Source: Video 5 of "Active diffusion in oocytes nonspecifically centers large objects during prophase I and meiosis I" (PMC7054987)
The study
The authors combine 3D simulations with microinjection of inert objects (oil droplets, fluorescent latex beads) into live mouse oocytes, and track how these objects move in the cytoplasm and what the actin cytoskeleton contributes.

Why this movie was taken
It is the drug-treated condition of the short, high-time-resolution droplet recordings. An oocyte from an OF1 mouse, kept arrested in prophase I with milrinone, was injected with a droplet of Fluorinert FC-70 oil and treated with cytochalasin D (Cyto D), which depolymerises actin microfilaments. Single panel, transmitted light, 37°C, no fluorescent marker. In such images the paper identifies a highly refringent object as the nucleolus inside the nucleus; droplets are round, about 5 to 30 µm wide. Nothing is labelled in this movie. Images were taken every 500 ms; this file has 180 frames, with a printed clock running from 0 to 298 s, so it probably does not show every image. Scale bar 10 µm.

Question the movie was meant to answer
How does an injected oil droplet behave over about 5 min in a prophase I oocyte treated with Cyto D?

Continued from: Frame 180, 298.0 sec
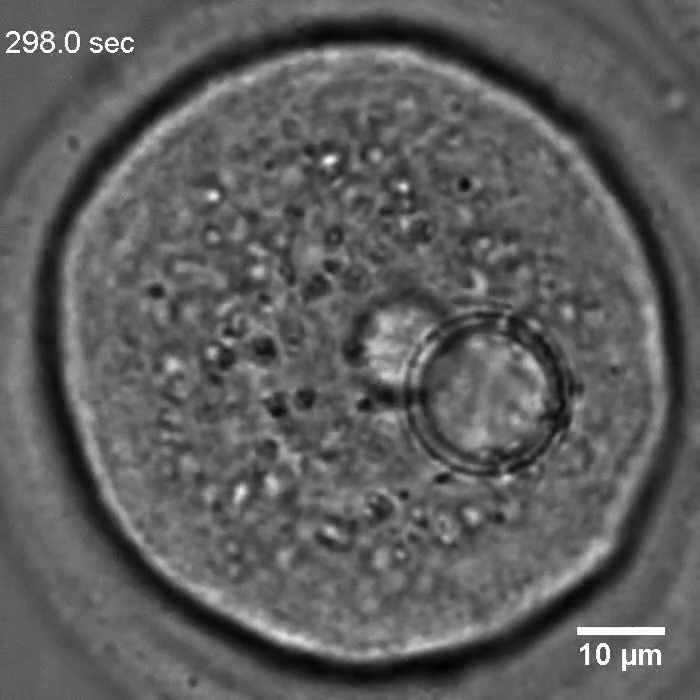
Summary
This prophase I mouse oocyte contains an oil droplet about 18 µm wide, a passive probe with no motors of its own. In untreated oocytes, other work shows that actin and myosin activity stirs the cytoplasm and displaces large bodies non-specifically [PMC9424315]. Cyto D should remove that drive, although actin is not visible here. From 0 to 298 s the droplet kept its off-centre place beside the nucleolus: the whole cell drifted by up to about 0.5 µm in the field, but relative to the surrounding granules the droplet moved less than 0.1 µm. Almost all granules kept their neighbours, so no flow developed, while some organelles faded and sharpened in place, probably by moving slightly in depth. One bright granule shifted about 1 µm, mostly between 163 and 255 s, while a similar granule beside it stayed still. The nucleolus was the most mobile large body: from about 30 to 65 s it slipped 0.3–0.4 µm, mainly along the droplet's flank rather than away from it, stayed near there until about 270 s with small adjustments, and slipped back by 298 s. Its edges moved unequally, by up to about 1 µm, so a small tilt or depth shift of nucleolus or nucleus probably explains this. Heat or residual microtubule forces could drive these small motions.

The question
Under Cyto D, the droplet stays essentially where it is for 5 min, round and off-centre, with no resolvable drift toward centre or cortex. The frames at 0, 51.5, 125, 233 and 298 s show this, and the nearby granules act as an internal reference. The paper's untreated recording (Video 4) shows what is missing. There the granules largely rearrange within a minute, and the droplet moves about 1.3 µm relative to the cortex in about 4 min, stepping roughly 0.2 µm every 10 s against about 0.03 µm here. The contrast fits loss of actin-driven agitation, but it compares one oocyte per condition with different droplets, and this movie does not report actin itself. Centring probably takes hours, so its loss is not tested here, and movement in depth could be missed.

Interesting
First, the nucleolus moved more than the droplet, then largely returned. The nucleoplasm may be more compliant than the cytoplasm, or the whole nucleus may rock. Residual forces are plausible: in other work, nocodazole further slowed nuclear droplets in formin 2-deficient oocytes, pointing to microtubule-based forces that remain without the actin mesh [PMC9424315]. I am fairly confident of the change in appearance, but not of its cause. Labelled chromatin and nuclear envelope, imaged in 3D under Cyto D with and without nocodazole, would separate these.

Second, two dark bodies near the nucleolus faded by 51.5 s and reappeared by 125 s close to their original places, whereas one bright granule moved about 1 µm and did not return. Reversible motion in depth suggests local confinement with rare escapes, though simple high viscosity remains possible (moderate to low confidence). Fast z-stacks of tracked organelles or beads could distinguish a plateau in mean squared displacement from free diffusion.

Third, the droplet persistently abuts or overlaps the nuclear region. It may indent the nucleus or be trapped against it, or merely lie above or below it (low confidence). Envelope-labelled 3D imaging, followed by Cyto D washout over hours, would show whether they touch and whether restored actin moves them apart.

